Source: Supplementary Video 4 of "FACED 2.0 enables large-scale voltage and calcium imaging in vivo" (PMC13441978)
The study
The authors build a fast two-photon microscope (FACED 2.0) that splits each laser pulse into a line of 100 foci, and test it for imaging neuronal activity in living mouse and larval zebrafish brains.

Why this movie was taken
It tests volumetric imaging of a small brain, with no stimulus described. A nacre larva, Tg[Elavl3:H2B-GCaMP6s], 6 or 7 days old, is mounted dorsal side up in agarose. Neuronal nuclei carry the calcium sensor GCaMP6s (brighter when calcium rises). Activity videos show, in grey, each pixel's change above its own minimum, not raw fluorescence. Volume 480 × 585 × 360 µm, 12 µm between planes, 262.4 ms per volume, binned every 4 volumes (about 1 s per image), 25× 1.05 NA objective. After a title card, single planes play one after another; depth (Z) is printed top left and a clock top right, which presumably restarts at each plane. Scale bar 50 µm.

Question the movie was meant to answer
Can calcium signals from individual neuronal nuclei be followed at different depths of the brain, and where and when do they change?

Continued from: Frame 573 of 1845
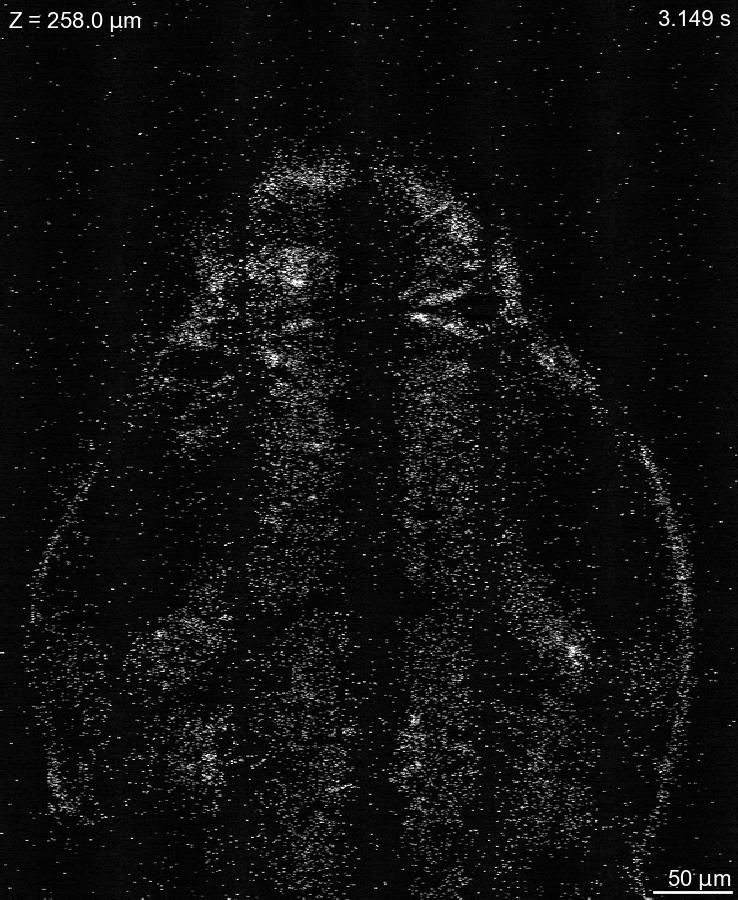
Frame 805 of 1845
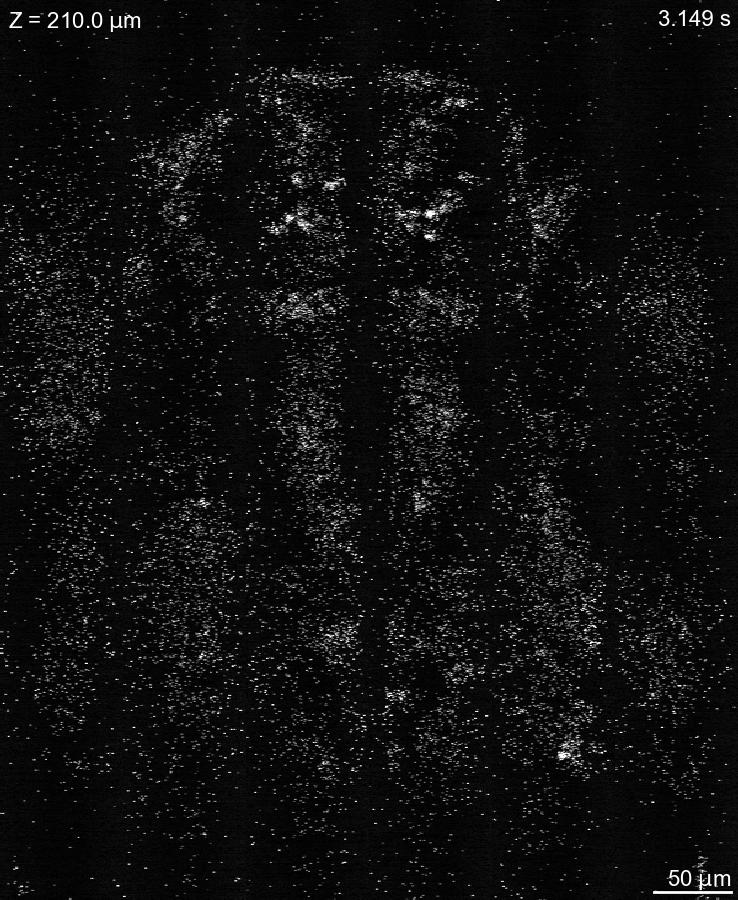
Two columns of neurons in front of and below the tectum, probably thalamus or pretectum, raised their calcium together on both sides. At 234 µm their front ends jumped at about 41 s, eased, and rose again at 58 s; the same columns at 222 µm rose at about 39 to 47 s and again at 56 s. The two sides rose and fell together, suggesting shared or commissural input. A rise in the same place in two planes argues against a small axial shift. Just behind, on one side only, a compact group at 234 µm was active from about 7 s onward.

Tectal firing stayed local. At 258 µm the bright wing spot and a neighbour were lit until about 16 to 20 s, confirming a transient, and another cell in that wing recurred at 33, 41 and 54 to 58 s. In the opposite wing separate cells lit at 7 to 16 s and at 41 s. Hindbrain cells on one side were active from about 7 to 33 s. At 246 µm a cluster in one tectal column lit at 22 to 30 s and again later. The tissue moved by less than half a micrometre.

In front of the habenulae, paired lobes meeting at the midline fit telencephalon; patches beside them may be olfactory tissue. The broad lateral territories now appearing at 210 µm might be retina. Both lobes already hold clusters of bright nuclei, onset unseen.

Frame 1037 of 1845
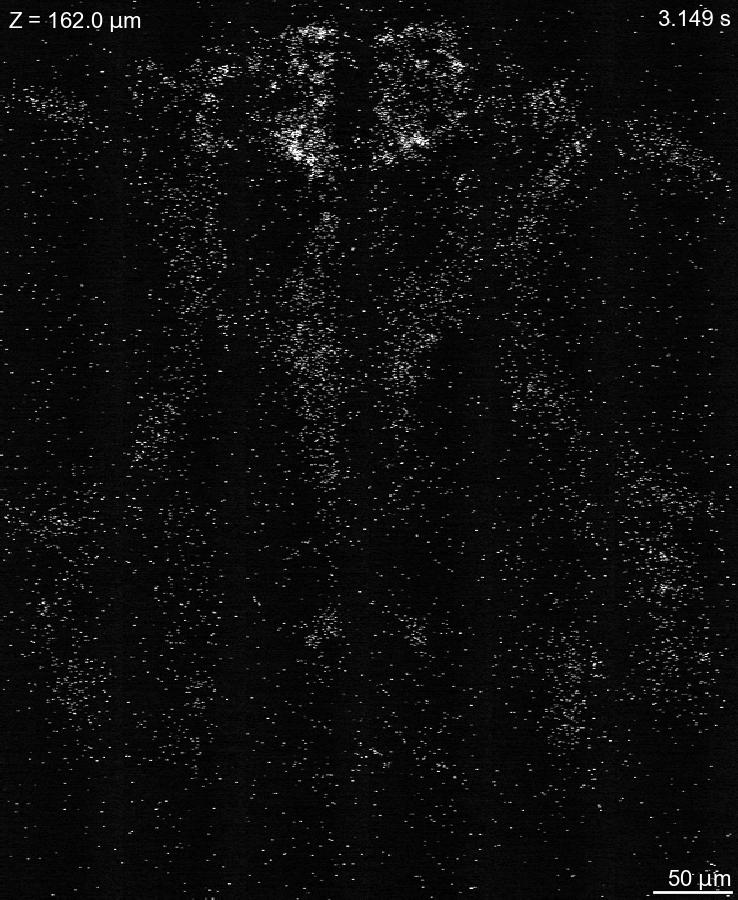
The bilateral diencephalic event extends deeper. At 210 µm the paired columns rose sharply at about 41 s, by roughly half on one side and a third on the other, partly fell, and rose again at 58 s; at 198 µm they rose from about 43 s. With the matching rise at 234 and 222 µm, one synchronous event spans about 36 µm of depth and fades out by 186 µm. Paired midline strips in the hindbrain at 210 and 198 µm also brightened from about 39 to 43 s. Common input, perhaps linked to a movement or a state change, could recruit both regions, but no behaviour was recorded.

Caudal clusters in both telencephalic lobes at 210 µm dimmed gradually from the first seconds to the end, except for one cell that stayed lit. This decline began well before the columns rose, so the two are not a simple exchange. On one caudolateral flank, a bright cell faded by about 16 s while others nearer the midbrain lit in turn.

At 186 and 174 µm scattered lobe cells kept changing without a shared burst, and a caudolateral group at 174 µm peaked at about 26 s and again at 47 to 51 s. Eyes now flank the brain as curved rims around dark interiors, and the tectum is leaving the section, as expected on the way ventrally. By 162 µm the lobes stand out with bright caudal margins whose onset is unseen.

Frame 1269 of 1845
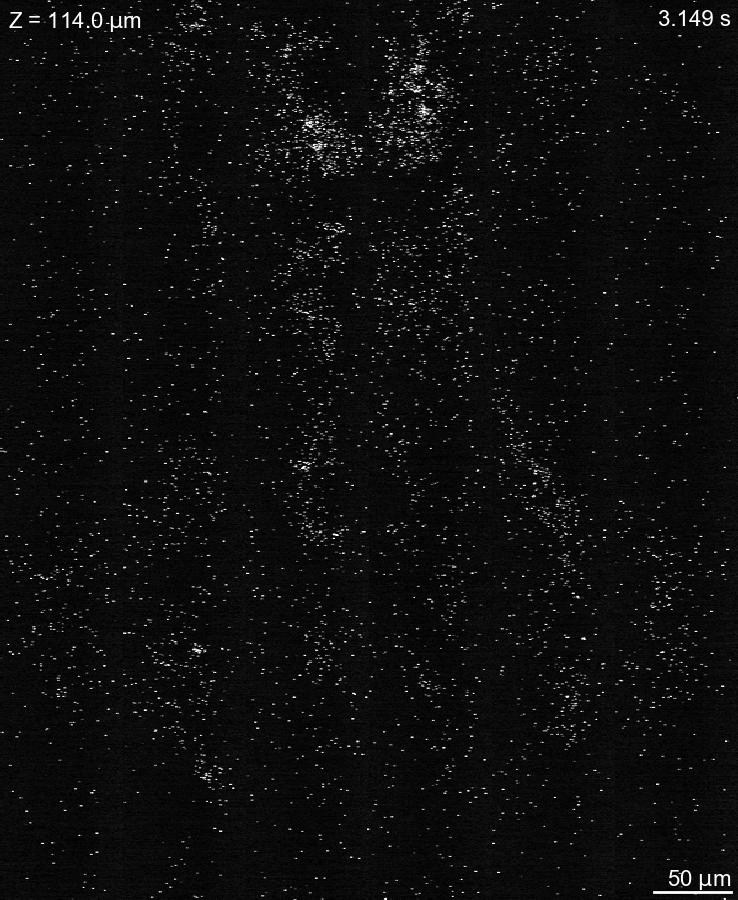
Neurons in one telencephalic lobe and in one caudolateral region changed calcium over tens of seconds, without a matched partner across the midline. At 162 µm, cells on the outer edge of one lobe climbed from about 30 s to a peak near 49 s, and cells at the same place at 150 µm peaked at about 47 s. The caudolateral group on the opposite side strengthened at 45 to 54 s at 162 µm, and at nearly the same times at 150 and 138 µm. Because the clocks mark the same volume times, this is probably one group of cells extending through some 24 µm of depth, possibly ventrolateral hindbrain or a cranial ganglion. An earlier, weaker peak at 150 µm, near 22 s, shows that it was active more than once. Lobe outlines stay put, so local firing fits better than tissue shift.

From 150 to 114 µm the lobes narrow and separate rostrally around a widening dark gap, while the neurons behind become a thin midline column between the eyes. These are anatomical changes on the way to the ventral forebrain. The signal weakens as expected when the light must cross more tissue. At 114 µm a compact caudolateral spot appears, with onset unseen.

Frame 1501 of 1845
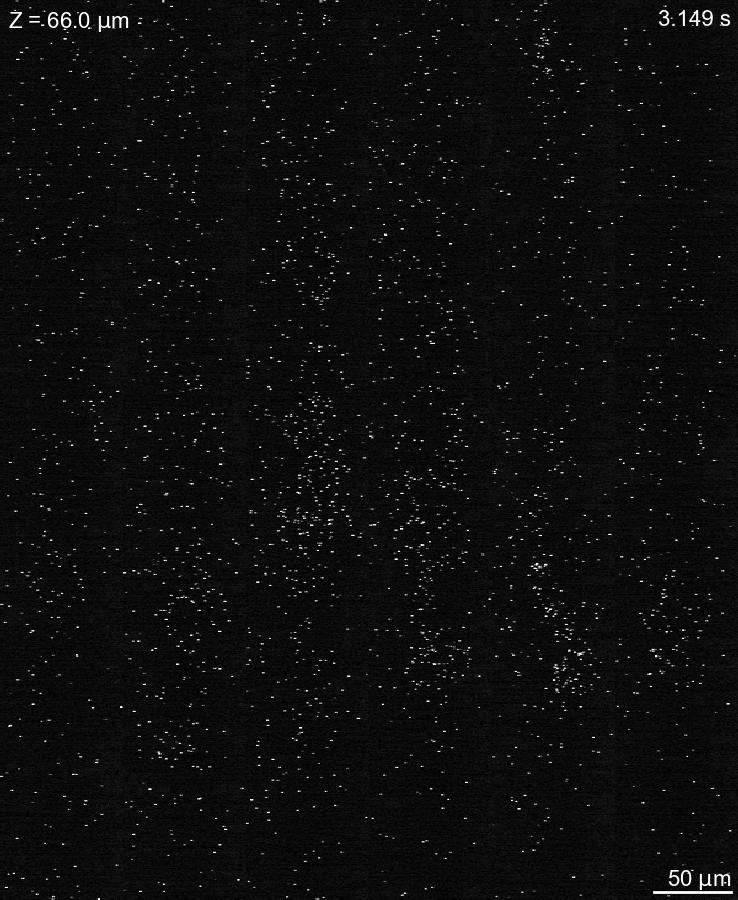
A small group of cells close to the midline at 78 µm was probably finishing a calcium rise. It is compact and bright from 1 to 9 s and down near background by 14 s, and nothing as strong appears at the same place 12 µm above or below. Its onset is unseen, and so quick a loss is short for nuclear GCaMP6s, so a brief movement cannot be excluded.

Elsewhere the ventral neurons give no firm event. At 114 µm the tissue just behind the lobes brightens only slightly after the first image, within the scatter between images. The compact caudolateral spot there was gone by 7 s, and a spot on the opposite flank lasts a single sampled image, so neither counts as firing. A far-lateral spot at 78 µm persists throughout, which fits stable tissue.

The lobes shrink from 102 to 66 µm because the planes pass below them. Behind them at 102 µm lie further paired midline groups separated by dark transverse bands. These are probably ventral telencephalon, preoptic area and hypothalamus with crossing fibre tracts between them. The signal keeps weakening with depth. At 66 µm, sparse speckle shows no clear neuronal event.

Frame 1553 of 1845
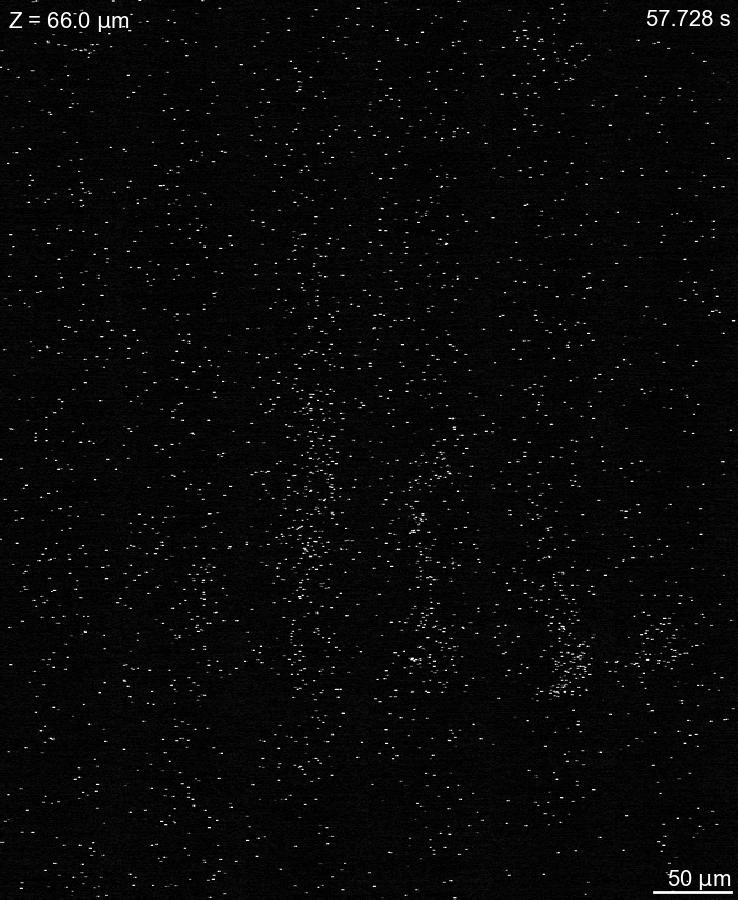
The neurons in this plane (66 µm) show no convincing calcium event over about 55 s. One dense flank group, roughly 130 µm lateral to the apparent midline, and a weaker one beside it persist while their points reshuffle, so labelled tissue under photon noise explains them better than sustained firing. A compact spot just in front of the flank group at 3 s is gone by 12 s. It could be the tail of a transient, but its onset is unseen. Spots in one medial column around 33 to 41 s, and in the far flank at 41 s, stay too close to the flicker to count as events. Small or slow responses could still be hidden.

Faint bands recur about 80 µm apart across the whole field, so uneven excitation between scan strips exaggerates the columns. The densest band is nonetheless real tissue: it is a column near the midline, a little over 100 µm long, that does not span the field. This far below the telencephalon it is probably hypothalamus, seen through most of the brain's thickness, which explains the weak signal.

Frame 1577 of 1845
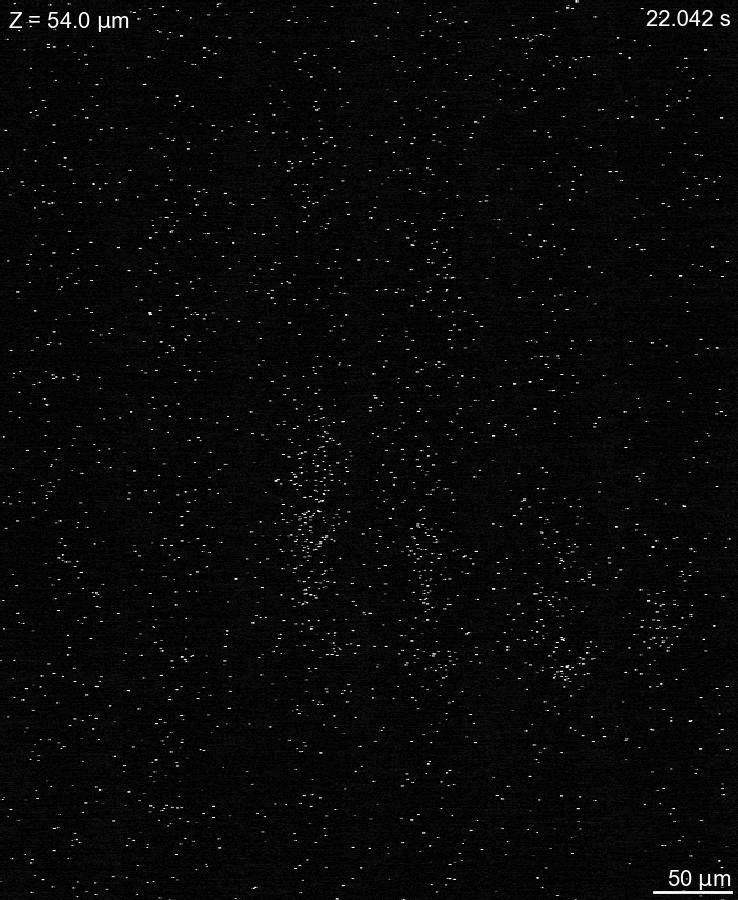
Neurons at this next plane (54 µm, clock restarted) show no firm calcium event in the first 22 s. No compact, nucleus-sized spot stays lit across successive images, as a GCaMP6s transient should. The densest medial band keeps its place while its points reshuffle, so labelled tissue under photon noise explains most of it. Part of its caudal half becomes slightly denser from about 9 s and stays so, which could be a weak rise in several cells but is close to the noise. The outermost flank group looks clearer at 18 and 22 s than at 5 s, but so few points change that flicker could produce this.

The bands recur at nearly the same lateral positions as 12 µm away, which supports uneven excitation between scan strips. Yet the densest one is strong over only about 130 µm of its length, and a strip effect alone should not end there, so some labelled tissue contributes, probably hypothalamus. The lateral flank group is sparser than at 66 µm. These planes are near the ventral floor of the brain, where few neuronal nuclei remain and most light is lost above, so the quiet says little about activity.

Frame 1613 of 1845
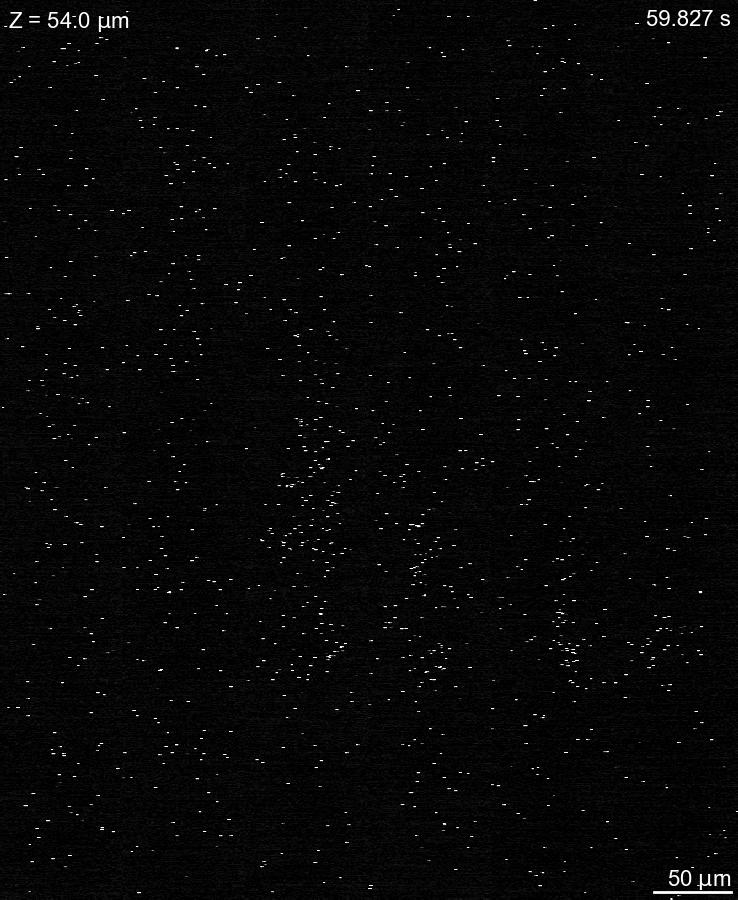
A small group of cells at the caudal end of the densest band (54 µm) probably had a weak calcium rise, the only event this plane supports. It is near background at 22 s, clear from 30 to 39 s at more than twice its earlier level, and back down by 47 to 51 s. Elsewhere off the band, noise did not stay this high over three successive images. At roughly 20 µm across it is wider than one nucleus and never fills in, so several neighbouring neurons, or light from cells just out of focus, fit better than one. A spot some 40 µm farther forward in the same band was also strongest at about 26 to 30 s and weaker from 43 s.

The outermost flank group, whose earlier strengthening might have been a slow rise, is weak at 30 s, nearly lost at 35 s and back from 39 s. That irregular flicker argues against one sustained GCaMP6s response.

The sparser final speckle again affects the whole field, as at the end of other planes, so it probably reflects image processing, perhaps an incomplete final bin, rather than falling neuronal calcium.

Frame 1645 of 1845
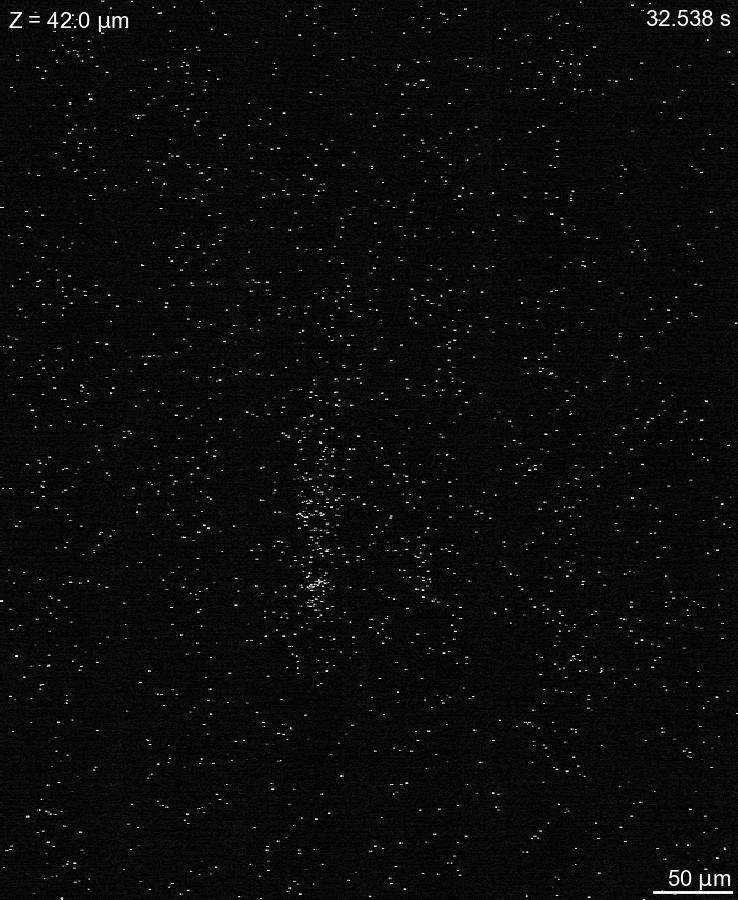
A small group of cells in this new plane (42 µm, clock restarted) probably raised its calcium and held it, the clearest event since about 78 µm. At the caudal end of the densest band, the group is indistinct at 3 s, faint by 7 to 12 s, compact by 16 s and still present at 20, 28 and 33 s. Its points reshuffle, but the cluster stays in place, unlike the surrounding flicker. At roughly 15 to 25 µm across, it is wider than one nucleus, so several neighbouring neurons firing repeatedly fit better than a single brief transient. The same place at 54 µm had brightened weakly from about 9 s to 30 s, as expected if these cells, or their out-of-focus light, reach 12 µm up.

The band just in front also looks denser from 24 to 33 s, but by much less. This close to the midline at the ventral end of the brain, the cells are probably hypothalamic; a fall to baseline in place would favour calcium over steady autofluorescence. The lateral flank groups seen at 54 µm are no longer distinct, consistent with a section nearing the edge of the brain, not silencing.

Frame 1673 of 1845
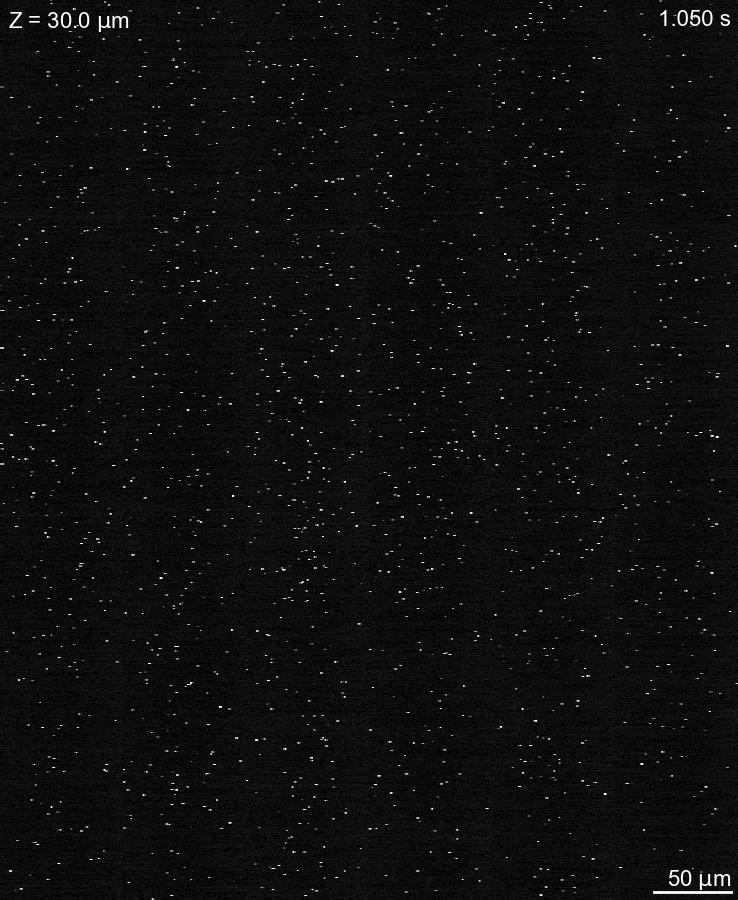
The small cell group at the caudal end of the densest band (42 µm) probably ended its calcium rise. It stayed compact at 37 and 41 s, was weaker at 45 s and was no longer distinct by 54 and 58 s, while the band in front remained. Having come up by about 16 s and lasted some 30 s, it fits repeated firing of neighbouring neurons better than one transient or steady autofluorescence, though slight axial movement is still possible.

I called the lateral flank groups no longer distinct, but one reappears faintly, farther caudally, from 41 s; its shape shifts too much to call firing. A compact spot beside the band at 58 s is unconfirmed, as the sequence ends.

At 30 µm (clock restarted), no tissue outline or cell cluster remains, so this plane probably lies beyond labelled brain, although very weak signal would look similar. Its field-long faint strips support uneven excitation or detection.

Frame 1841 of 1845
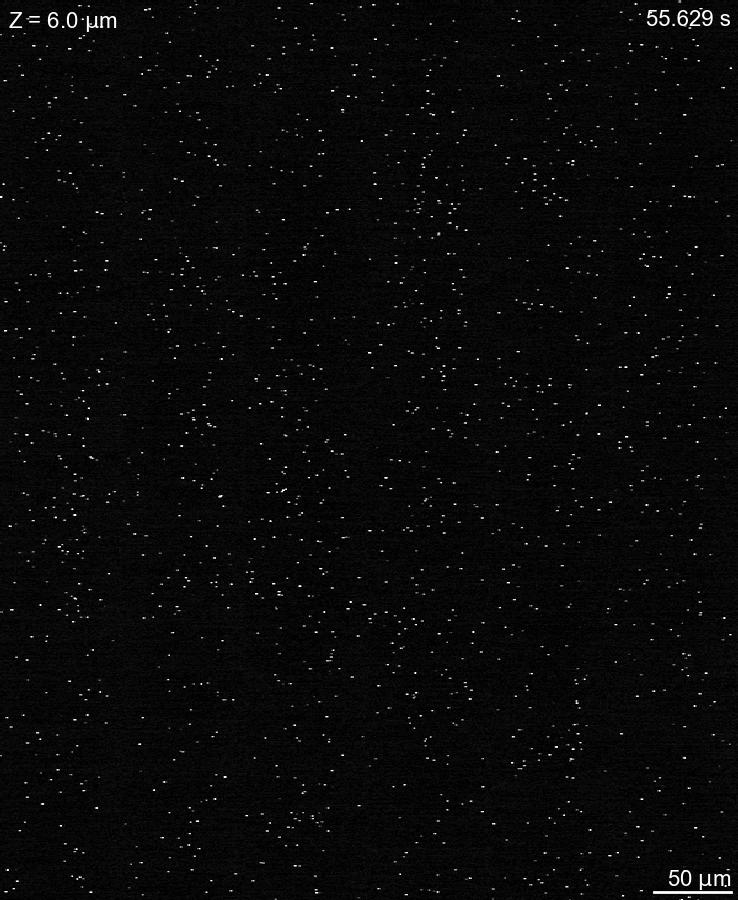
Cells near the ventral end of the brain left a last trace of activity at 30 µm. At the place where the group was active at 42 µm, a loose patch roughly 15 to 20 µm across is near background at 1 s, raised from about 9 s, strongest near 26 s, still up at 39 s and weaker after 47 s. Other parts of this plane do not do this. The course follows the 42 µm group, and clock readings match across planes, so the same neurons, or their out-of-focus light, probably reach this depth. That weakens my claim that 30 µm lies beyond labelled brain.

At 18 and 6 µm no brain outline or nucleus-sized spot stands out, and the loose clumps at about 56 to 58 s are no stronger than flicker. These planes probably lie below the labelled neuronal tissue, or too deep for enough light to return, so their quiet is not neuronal silence. Across the movie, calcium changes in single cells and small groups were resolved mainly from the dorsal to the middle planes.

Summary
In this larva, firing admits calcium and some reaches the nucleus, where H2B-tethered GCaMP6s reports it for seconds. The planes run from dorsal (354 µm) to ventral (6 µm): surface tissue, then tectum with cerebellum behind it, habenulae, telencephalon between the eyes, and a faint midline column that is probably hypothalamus. A second larva filmed in the same study shows the same order. Each plane is shown for about 60 s. Signals in neighbouring planes match best at equal clock readings, so the planes show the same minute.

At 330 µm, cell groups on both sides, probably cerebellar, became active in stages, one side from 7 s and the other from 37 s; fewer cells did so at 318 µm. Tectal neurons fired singly or in small sets. Two tectal cells about 70 µm apart at 282 µm fired together three times. At about 40 s, paired columns that are probably thalamus or pretectum rose together on both sides from 234 to 198 µm, with midline hindbrain strips, and rose again near 57 s. Telencephalic clusters at 210 µm dimmed gradually throughout. A ventral group at 42 µm rose by 16 s and faded after 45 s. No brain-wide burst was seen.

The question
Largely yes for the dorsal and middle planes. Nucleus-sized signals could be followed at 330 µm (frames 225 to 277), 318 µm (281 to 337) and down to about 138 µm (to about frame 1205), where compact spots held position and individually brightened or faded. Dense clusters were not always separable into nuclei. At 354 µm the tissue is probably not neuronal. Below about 78 µm only small groups could be followed, at 54, 42 and faintly 30 µm, and 18 and 6 µm show no recognisable tissue. Because display is above each pixel's minimum, steady activity, silence and absent labelling cannot be told apart. Region names rest on position alone.

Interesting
1. Neuronal groups about 95 µm apart behind the tectum at 330 µm lit at matching levels, but one side led by about 30 s. This could mean shared input or commissural spread. The activity is fairly certain, the coupling is not. Recording fictive swimming or eye movements over many repeats, then ablating one group, would test it.

2. Paired columns below the tectum rose together at about 40 s and again near 57 s across some 36 µm of depth, with midline hindbrain cells. Agreement between sides and across four planes makes the event real and argues against tissue movement; its cause is unknown. Longer recordings with tail and eye tracking would show whether it accompanies movement or a change of state.

3. A cell on the inner edge of a flank band at 318 µm, where tectal superficial interneurons lie (PMC5702351), stayed lit for about 50 s, longer than a single brief transient should last. Sustained or repeated firing is probable, but slow drift is possible. Voltage imaging, or a calcium-insensitive nuclear marker alongside GCaMP6s, would separate them.

